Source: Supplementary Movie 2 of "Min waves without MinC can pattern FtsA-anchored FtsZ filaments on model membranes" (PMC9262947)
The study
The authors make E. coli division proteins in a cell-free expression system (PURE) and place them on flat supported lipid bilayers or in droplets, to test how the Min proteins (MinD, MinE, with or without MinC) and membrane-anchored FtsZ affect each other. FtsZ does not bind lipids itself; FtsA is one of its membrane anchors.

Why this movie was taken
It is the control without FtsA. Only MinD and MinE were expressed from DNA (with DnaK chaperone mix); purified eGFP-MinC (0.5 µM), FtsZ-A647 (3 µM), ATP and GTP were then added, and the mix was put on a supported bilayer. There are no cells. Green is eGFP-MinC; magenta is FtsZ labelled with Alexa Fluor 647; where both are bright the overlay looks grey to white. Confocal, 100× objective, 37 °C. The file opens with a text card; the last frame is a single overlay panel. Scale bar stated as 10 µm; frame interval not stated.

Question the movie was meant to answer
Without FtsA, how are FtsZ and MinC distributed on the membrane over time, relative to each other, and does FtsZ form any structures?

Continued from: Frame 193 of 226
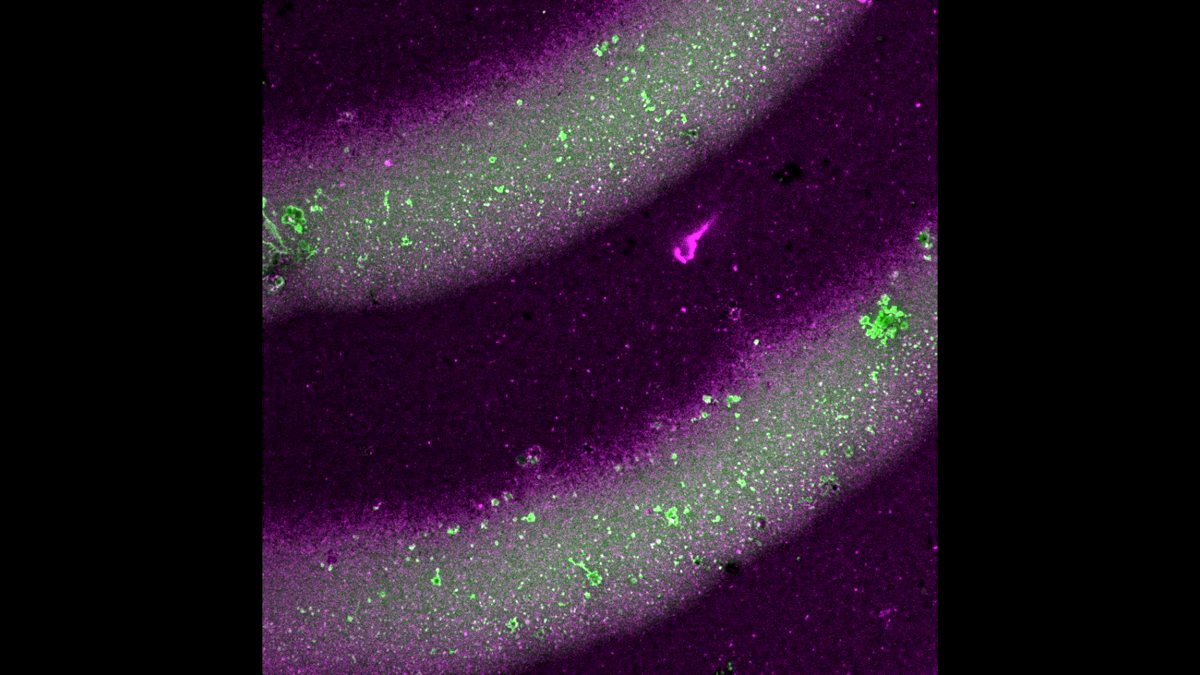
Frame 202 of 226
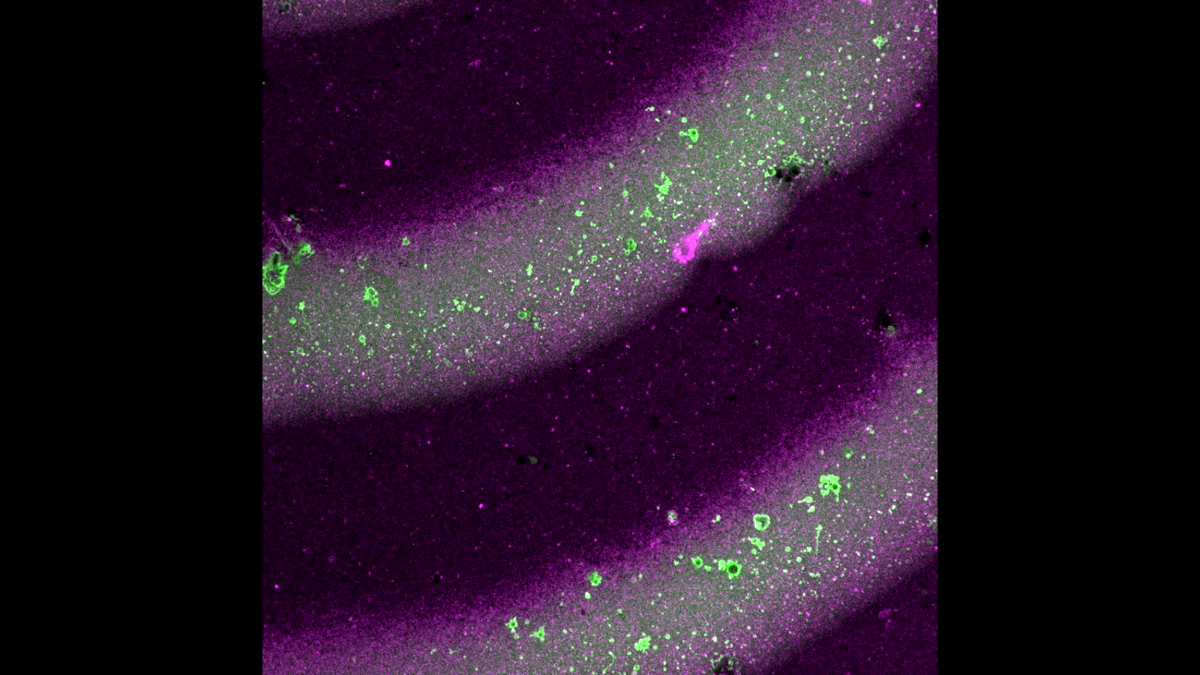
MinDE has started a fourth recorded pass over the comet-shaped FtsZ body, with the front now reaching it as it did at frames 99, 133 and 168. The period remains about 33 frames, so ATP-driven cycling shows no sign of running down. eGFP-MinC and FtsZ-A647 again arrive together, and the front steps back around the same dark cluster, whose edges are only beginning to load. This repeat in one place points to a local membrane obstacle or delay, not a random wave instability.

In the next band, several dark or weakly rimmed vesicles at the front have become strongly MinC-coated. The heavily coated mass near the rear has unloaded to a dark cluster with a small residue, and another dense cluster is now a whiter remnant in the FtsZ fringe, again MinC-depleted first.

One vesicle keeps its coat while its thread disappears, through protein release, retraction or movement out of focus. Another thread has gained MinC. FtsZ still forms no filament network.

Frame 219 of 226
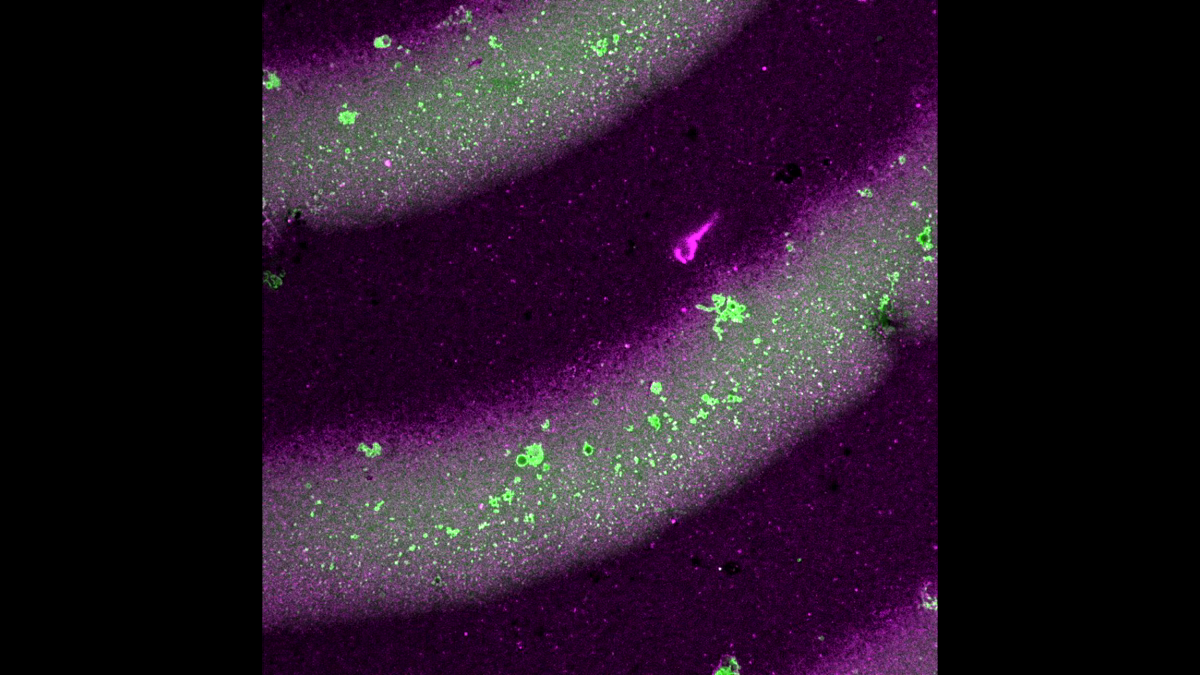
MinDE has driven a full loading and release pass over the comet-shaped FtsZ body, which now lies in the trough just behind the FtsZ fringe. This fourth pass again fits within 17 frames, so the cycle is holding its pace.

The branched tangle beside the body has reappeared where it lost its coat at frame 193. Its cluster was dark in the trough, then held up the front while its threads gained eGFP-MinC, and is now densely coated near the rear. Several arms return in the same layout, which favours lipid tubes that persist bare between waves, but one arm now reaches further than before, so some retraction and regrowth with each wave remains possible.

The next cluster loaded heavily and is already stripped dark, and the cluster ahead is now denting the front in turn. Several strongly coated vesicles of the departing band are also dark again.

FtsZ-A647 still arrives with MinC, outlasts it at the rear and leaves. Over four passes without FtsA it has formed no filament network, consistent with FtsZ being a reversible passenger on MinC–MinD.

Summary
MinD and MinE, made from DNA, sustain waves on the bilayer. From other work, ATP-bound MinD binds lipid and recruits MinC and MinE, and MinE then triggers hydrolysis and release. eGFP-MinC reports MinD-rich bands, and FtsZ-A647 probably rides on MinC. Frames 1 to 89 are a title card, and the rest holds 16 pictures, each shown for eight or nine frames. The waves were established by frame 90, so their onset is not shown. The bands advanced about a quarter of their spacing per picture, always towards the sharper edge if the smallest step is taken. The period is about 33 frames, just under four pictures; real time is unknown because the interval is not stated. Four passes crossed a fixed FtsZ body (99–116, 133–150, 168–185, 202–219). FtsZ and MinC arrived together at the front, but FtsZ persisted behind MinC before leaving. Adherent vesicles loaded and unloaded with the wave, often late. Period and MinC level held steady, so cycling showed no sign of running down; FtsZ signal in the bands fell only slightly, possibly by bleaching.

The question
Without FtsA, FtsZ co-localises with MinC in travelling bands, is low in the troughs, and extends past MinC at the rear (frames 116, 159, 185, 219). MinC-rich membrane therefore does not exclude it, unlike in the companion recording with FtsA, where FtsZ is depleted from MinC bands. The movie answers distribution clearly. It answers structure partly: FtsZ shows diffuse signal, puncta and one persistent, probably aggregated body, but no visible filament network. Short protofilaments below resolution remain possible. Recruitment through MinC–MinD is the likely mechanism, and unanchored FtsZ is reported to follow MinCDE waves elsewhere [PMC6803595], but co-localisation does not prove binding and this movie has no MinC-free comparison.

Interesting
First, FtsZ outlasts MinC at the rear by about 7% of a cycle, and on some vesicles too. Sparse MinC may retain FtsZ polymers, and low MinC would be hidden because the display shows it as black. Display scaling alone cannot explain the lag, since at the same shown MinC level FtsZ is higher at the rear than at the front. I am confident in the asymmetry, less in the cause; calling it a lag also relies on the inferred direction. Faster imaging, swapped dyes, labelled MinE, and FtsZ mutants unable to polymerise or bind MinC would test it.

Second, vesicle clusters load and unload late, and the front dents at the same clusters in successive cycles (frames 108, 142, 176, 210), then nearly heals beyond them. They may block the bilayer or act as local sinks for MinD. The delay is clear; the mechanism is not. Passive obstacles, compared with added vesicles of controlled lipid composition, could separate these.

Third, the branched tangle is coated at frame 116, nearly bare at 159, and coated again at 185 and 219, with one arm longer at the end. Its threads carry much MinC and moderately raised FtsZ. These are probably lipid tubes, and MinDE waves are known to draw flat vesicles into tubules reversibly [PMC7986748]. Because each cycle is sampled slightly later than the last, small differences between cycles partly reflect wave phase. I am moderately sure of tubes and unsure of remodelling. A lipid dye and a run without FtsZ would test both.

